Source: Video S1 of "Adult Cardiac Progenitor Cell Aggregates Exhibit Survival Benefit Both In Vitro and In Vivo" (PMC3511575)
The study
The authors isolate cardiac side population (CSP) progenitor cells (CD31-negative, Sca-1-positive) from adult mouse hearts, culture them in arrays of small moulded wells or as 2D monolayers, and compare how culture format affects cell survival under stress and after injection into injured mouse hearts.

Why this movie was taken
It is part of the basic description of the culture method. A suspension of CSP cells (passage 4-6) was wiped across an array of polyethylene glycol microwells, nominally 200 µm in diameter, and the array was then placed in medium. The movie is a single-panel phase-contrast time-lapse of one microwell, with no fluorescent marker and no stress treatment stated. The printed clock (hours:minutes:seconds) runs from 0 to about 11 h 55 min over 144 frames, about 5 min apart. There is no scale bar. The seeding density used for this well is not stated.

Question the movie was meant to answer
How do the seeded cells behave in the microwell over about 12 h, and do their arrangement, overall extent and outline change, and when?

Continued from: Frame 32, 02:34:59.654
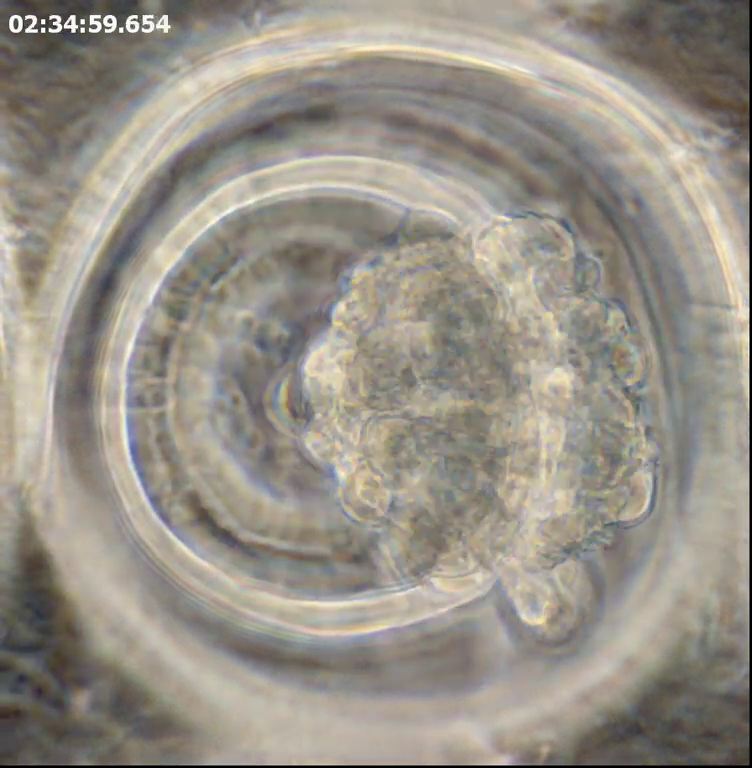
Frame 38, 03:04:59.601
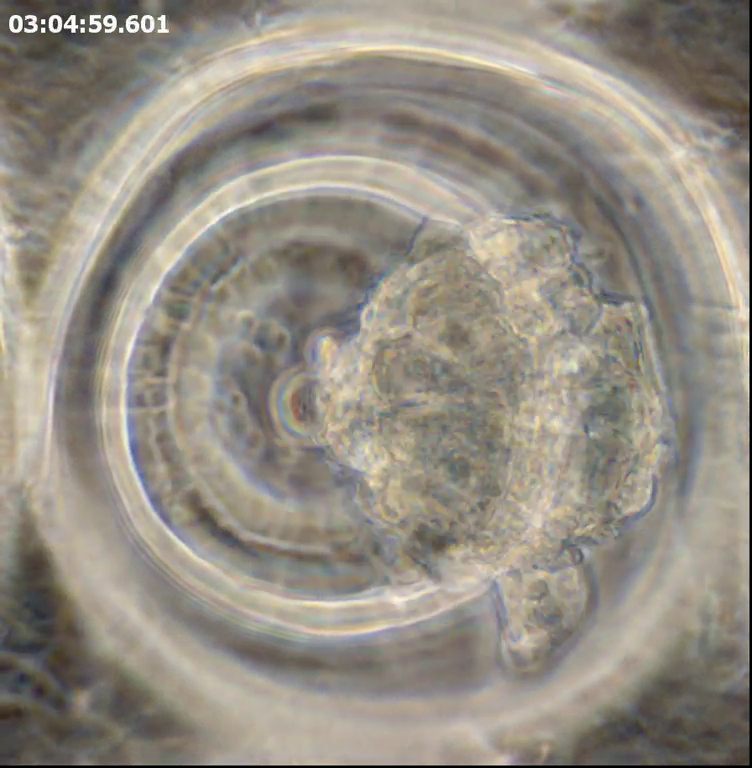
The cells are tightening the aggregate's surface more than shrinking its extent. The upper wall-side margin loses its separate bulges and retreats by roughly half a cell diameter, while a round cell lower on that side blends into its neighbours. The margin running to the upper arc is now nearly straight, as expected if cadherin-linked cells carry actomyosin tension between the core and an anchored or lagging remnant. The free margin edges outward and the lower lobe lengthens, so part of this is still sliding or redistribution.

Inside, a rounded profile sharpens and then broadens; by the end, curved boundaries and a persistent cleft separate several groups. The fading I read as integration was therefore incomplete or partly focus. These could be local clumps not yet fully merged.

The dome grows over about 20 minutes into most of a sphere roughly a cell across, because the cells beside it retreat while its outer edge holds its place. It is probably a rounded, loosely held cell: it has the dark, ringed look of the loose cells seen outside the well earlier. A large bleb remains possible. A small bright projection appears beside it in the last frame, possibly a bleb.

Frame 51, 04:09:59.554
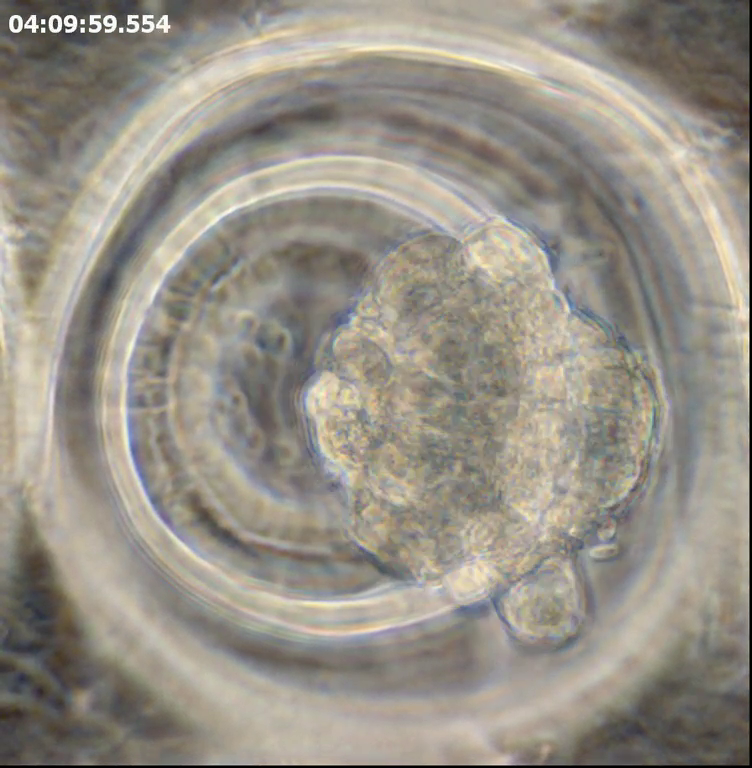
The cells are rounding the whole group into one body, redistributing more than shrinking it. The free side leads: its upper corner pulls in within the first 10-20 minutes and then smooths, while the remnant reaching the upper arc is drawn in. The lower lobe shortens and rounds mainly toward the end. The middle and lower wall-side margin bulges outward, so net narrowing is small. Tension across cadherin-linked cells probably minimises free surface and displaces cells toward the wall side.

Stray cells come and go. A bright cell stands out on the rim near the lower end from about 3:10, one to two cell diameters away, and no longer stands apart by 3:30; neighbours probably pulled it back. The dark sphere is gone by 3:10, with a rounded profile just inside the margin. At 3:45-3:50 a similar sphere stands almost clear lower down, from where another rounded profile lay, and it has sunk back by 4:00. A rounded cell moving out and in fits this best, though a large contractile bleb is possible.

Inside, the cleft is sharp early, then fades and stays indistinct, consistent with clumps fusing, though greater thickness or focus could hide borders. Small bodies beside the lower lobe may be shed fragments.

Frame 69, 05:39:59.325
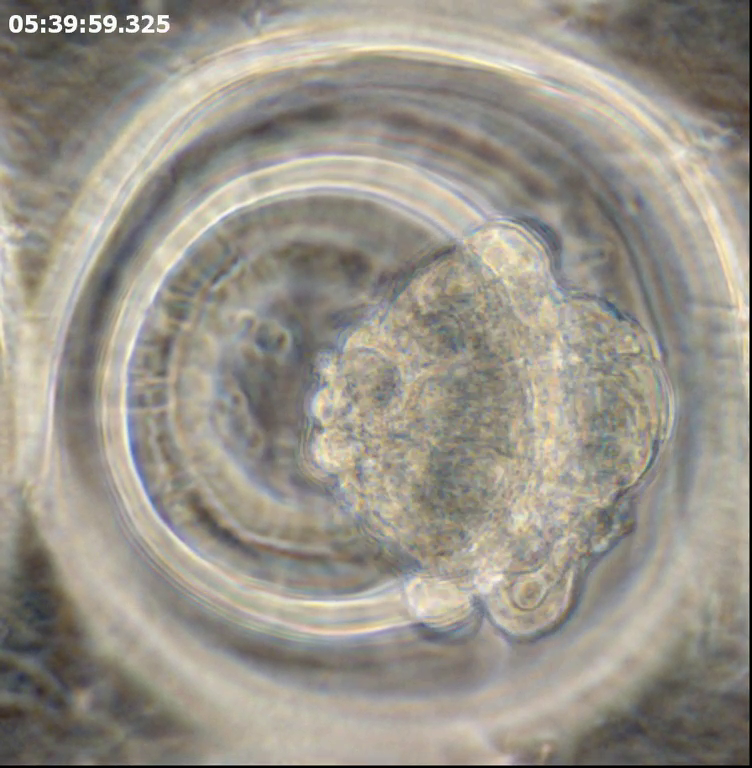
The aggregate now behaves as one cohesive body whose surface is being pulled taut rather than shrinking further. The bulging upper wall-side shoulder draws in and becomes a nearly straight margin, and the lower wall-side margin smooths too. Tension along cadherin-linked surface cells would do this, but the free side edges outward and overall extent barely changes, so cells are mainly being redistributed. Most interior borders stay blurred, consistent with closer packing, though thickness also hides them.

The ends lag. At the lower end a bright cell spreads outward over the rim as a second lobe, while the older lobe gains a broader base and shows a ringed profile, perhaps a vacuole or an overlapping cell.

A dark sphere again swells from the middle wall-side margin at about 4:35, sinks partly back at 4:55, then stands almost clear from 5:00 to 5:20. By 5:25 it is gone, and a rounded profile of similar size lies just inside the margin, so it was most likely drawn back rather than lost. Its size and its repeated exits suggest a rounded, loosely integrated cell; a large bleb that swells and retracts would look similar.

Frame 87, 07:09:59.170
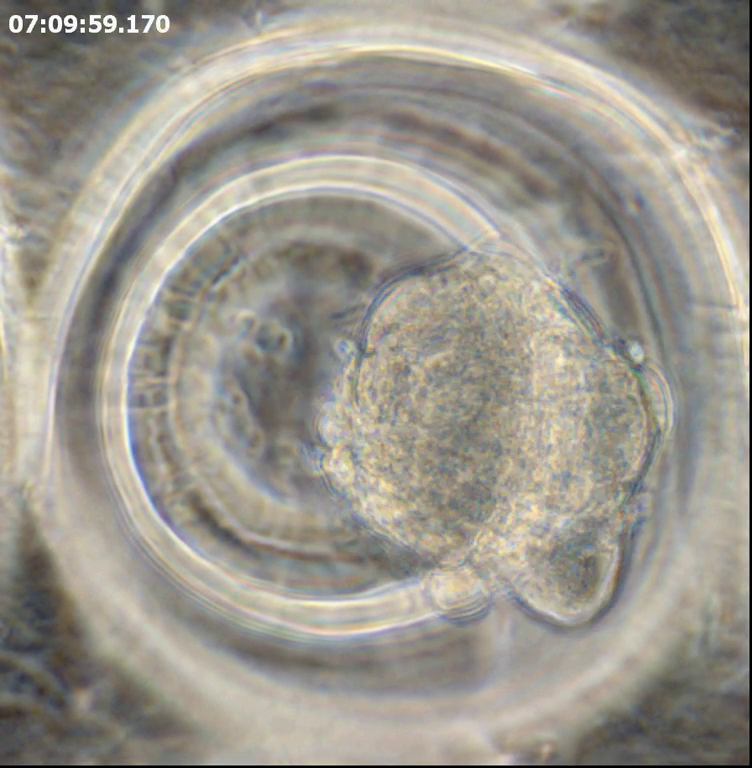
The aggregate is now absorbing its protrusions and rounding up, with only slight shrinkage. The upper lobe changes little at first, then shrinks to a small knob, is briefly drawn to a point at the arc, and flattens into the body. The deep notch beside it fills, leaving a nearly straight upper free margin. Meanwhile the taut upper wall-side margin swells into a smooth dome, so cells pulled in from the rim are probably being redistributed into the core. Cadherin-linked surface cells under actomyosin tension would do this.

The rounded profile inside the wall side becomes angular, then fades, as expected if that cell or clump is squeezed and covered by neighbours, although thickness could hide it. Small round cells or blebs still bead this margin, and a few bright bodies sit on the surface.

The lower end still lags: the bright second lobe draws back toward the group, but the older lobe broadens and keeps projecting. Its ringed profile is gone within fifteen minutes, replaced by a dark centre, probably overlapping or denser cells; a lasting vacuole is unlikely.

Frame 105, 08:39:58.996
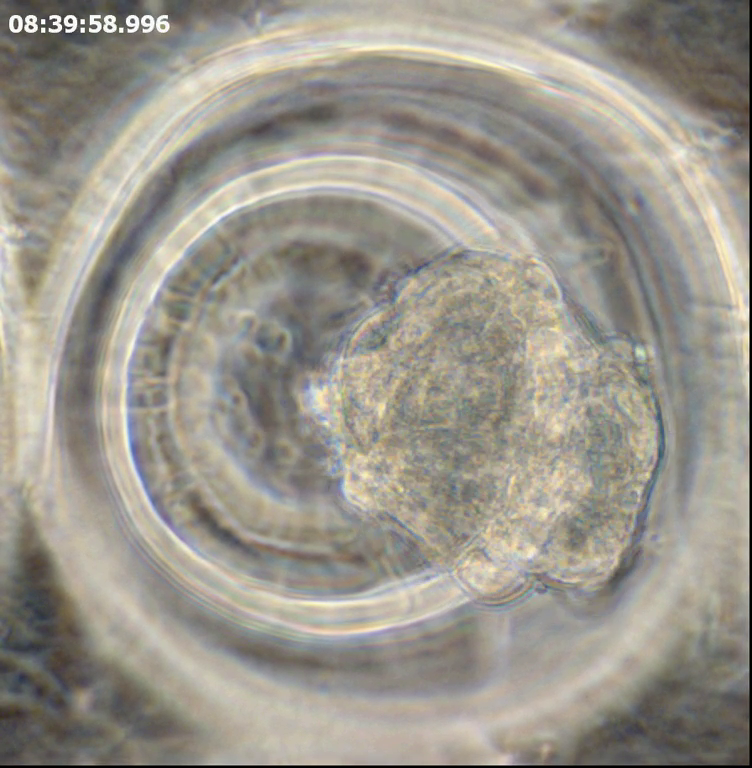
The aggregate is finally taking in its lagging lower end, shrinking slightly as it rounds. The older lower lobe shortens over the first hour, its dark centre fades and the notch above it fills, leaving a low shoulder. The second lobe first rounds up and swells outward, then moves along the rim toward the older lobe and settles into a broader mound; it is still distinct. Cells here probably widen cadherin contacts while actomyosin tension pulls them in, although rolling off the rim could help.

The upper end behaves less steadily: a round knob swells again at the arc, then sinks into a broad shoulder in the last half hour, so the absorption I described last time was partly reversible. A notch has reopened on the upper free margin.

On the wall side, the beaded margin tightens inward as small bright bodies gather into one cluster outside it, perhaps blebs, fragments or excluded cells. Beside it a curved boundary sharpens late, setting off a local clump, so fusion remains incomplete.

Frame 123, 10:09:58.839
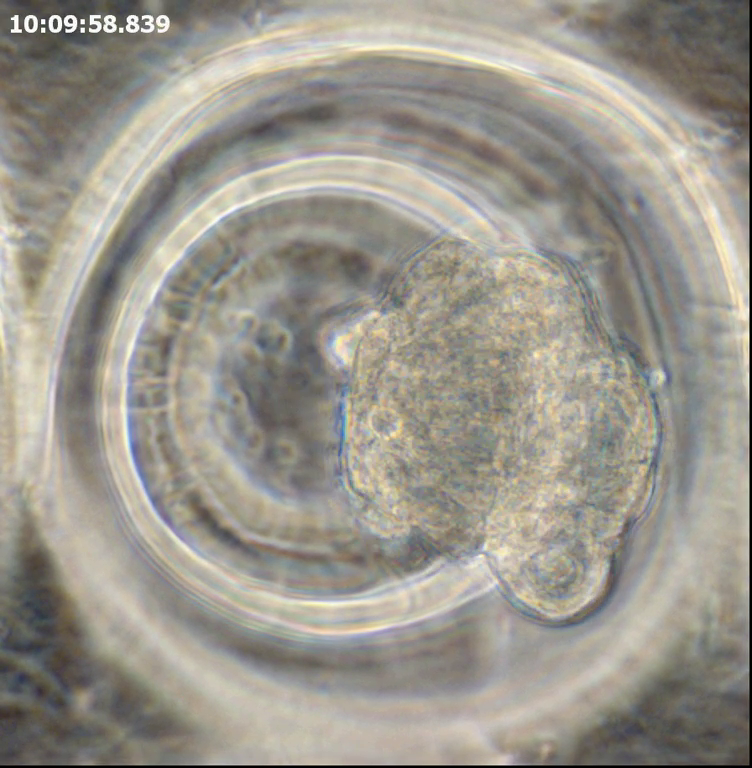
The cells are smoothing the core into one body, but the group is still redistributing and lengthening slightly rather than compacting further. Along the wall side, the beads disappear into a smooth, nearly continuous margin and the curved boundary beside them fades. The bright bodies outside slide gradually toward the upper end and remain as one compact, excluded knob. At the upper end a round knob swells again at the arc within about ten minutes, stays for roughly an hour, then merges into a broad rounded shoulder, and the notch beside it becomes shallow. Spreading cadherin contacts and cortical tension would explain both, though thickness hides many borders.

At the lower end, the second lobe flattens into its neighbours within about half an hour; the older lobe then lengthens outward, rounds and develops a ringed centre. My statement that this end was finally being taken in was premature: tension elsewhere may be pushing cells into it, or it may be rolling over the rim.

A small round profile just inside the wall-side margin fades and sharpens again, perhaps a vacuole, rounded cell or engulfed fragment.

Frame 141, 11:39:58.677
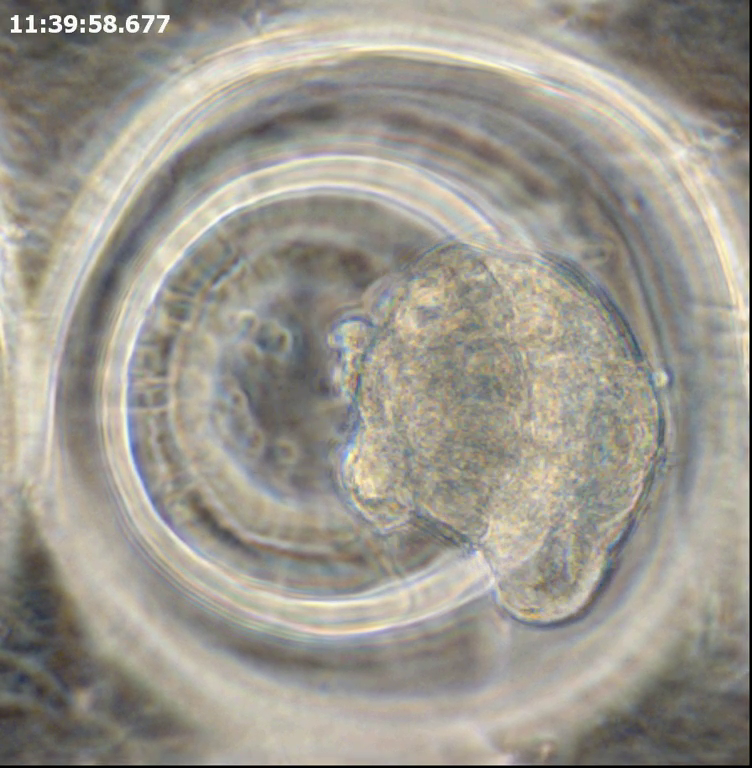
The cells are still smoothing their shared surface, but the aggregate is no longer getting smaller. On the free side, the upper notch fills over about 45 minutes, leaving one continuous curve from the upper shoulder to the middle of that margin. Cadherin-linked surface cells under cortical tension would do this, with cells redistributed rather than packed tighter, since the wall-side and free-side limits barely move.

The wall-side surface is less stable. The bright knob flattens into a nearly smooth margin by about 10:55, so calling it excluded was premature. A bright cap then swells there and breaks up into several small round bodies, while a separate bulge forms lower down. These could be blebs, rounded cells squeezed out or fragments from dying cells; without a marker they cannot be told apart.

The lower lobe loses its ringed centre for a dark one, probably overlapping cells, and still projects. After nearly 12 hours the group is cohesive but not a sphere.

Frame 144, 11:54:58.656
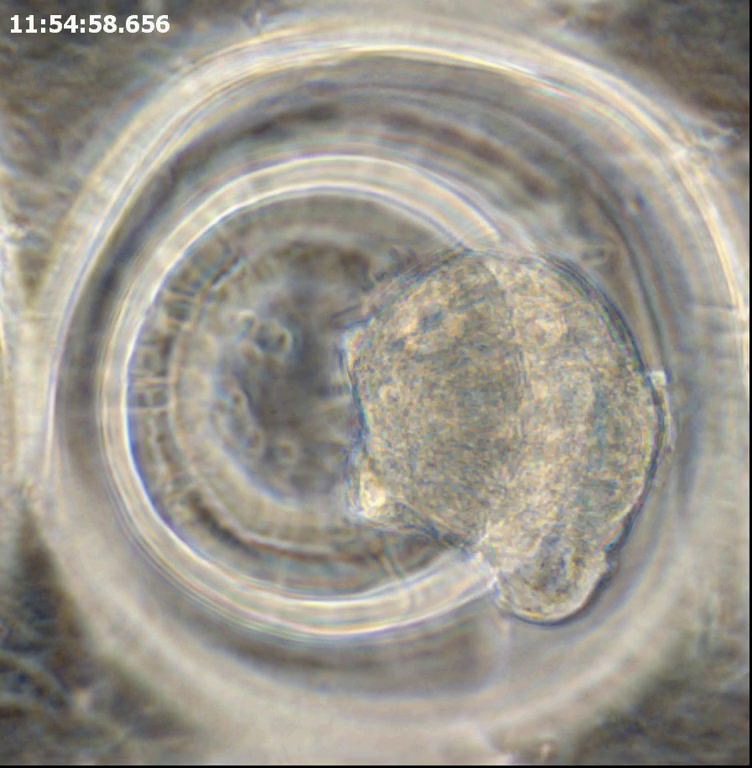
The cells are pulling their wall-side protrusions back into the common surface while the group keeps nearly the same extent. The cluster of small round bodies flattens to a low, bright-edged rim within about five minutes, and the faint shoulder above it draws in. The lower bulge shrinks more gradually, leaving a small bright tip. Cortical actomyosin probably pulls these parts in as cadherin contacts spread. Loose fragments are now less likely as the main explanation, since fragments would more readily drift away than flatten, but large blebs or rounded cells remain possible. Similar smoothing has reversed before, so this may not last.

The free margin barely moves. The lower lobe still projects with a dark, uneven centre and a small notch, so the body is not spherical. Across the 12 hours, loose cells became one cohesive aggregate: most narrowing came in roughly the first three hours, followed mainly by reshaping and uneven surface smoothing.

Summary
CSP cells on a gel that gives integrins little grip mostly have each other to hold. They joined into one cohesive body, probably through spreading cadherin contacts and cortical actomyosin tension, neither of which is labelled here. In epithelial lines, blocking E-cadherin or actin impairs spheroid formation, and inhibiting the integrin effector FAK slows early aggregation (PMC6361217), so integrins bound to the cells' own matrix could also contribute.

At first the rounded cells slipped past one another in a loose heap. From about 20 min margins on several sides drew in, and by 30-40 min wall-side cells retreated together and local clumps formed. By 1:50 the group's width had fallen by a little over a quarter. Surface smoothing then became more prominent: free-side cells were gathered in by 2:35, and most interior borders were indistinct by 5:40, though thickness also hides them.

Narrowing then slowed but did not stop: width was about 35% below the start at 5:40 and about 40% below at 11:55. Protrusions repeatedly formed and were drawn back, and the final body was off-centre with a lower lobe.

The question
The cells aggregate and compact without added stress. Their arrangement changes from distinct rounded cells (0:00) to clumps (0:40) and then a cohesive mass (5:40). Seen from above, the extent falls fastest in the first two hours, with roughly half the projected area lost by 1:50, and more slowly afterwards, to a little over 40% of the starting area. The outline changes from lumpy to mostly smooth, chiefly by 5:40, but not to a sphere by 11:55.

The movie answers clearly for this well's arrangement, extent and outline. It answers only partly for CSP cells in general: one well, unknown seeding density, no scale bar, no height and no markers. It does not show the adhesion mechanism, survival or volume change.

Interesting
1. Compaction is asymmetric. Wall-side cells retreat while the free side stays across the inner rim. The rim may hold these cells, or the initial heap or flow may have biased them. The asymmetry is clear; its cause is uncertain. Test centred and offset seeding in flat and ridged wells, tracking labelled cells with blebbistatin or still medium.

2. Rounded protrusions on the wall side swell and are drawn back. A sphere about one cell across stands out three times between 2:30 and 5:20, and a cap swells and breaks up after 10:55. They could be loosely held rounded cells, contractile blebs or dying cells. Reversibility is fairly certain; identity is not. Image membrane and actin reporters with a caspase or viability dye, and inhibit ROCK.

3. Shrinkage is fast and then slow, and a lower lobe persists after its neighbours fuse. Tissue may behave like a viscous body whose rearrangement slows as contacts mature, or the lobe may be pinned or less adhesive. N-cadherin recovering after enzymatic detachment, as in fibroblasts (PMC7787963), could also set the pace. I am moderately sure of the slowing and unsure of the reason. Test with 3D volume measurements, cadherin blocking or calcium removal, and aggregate-fusion assays.

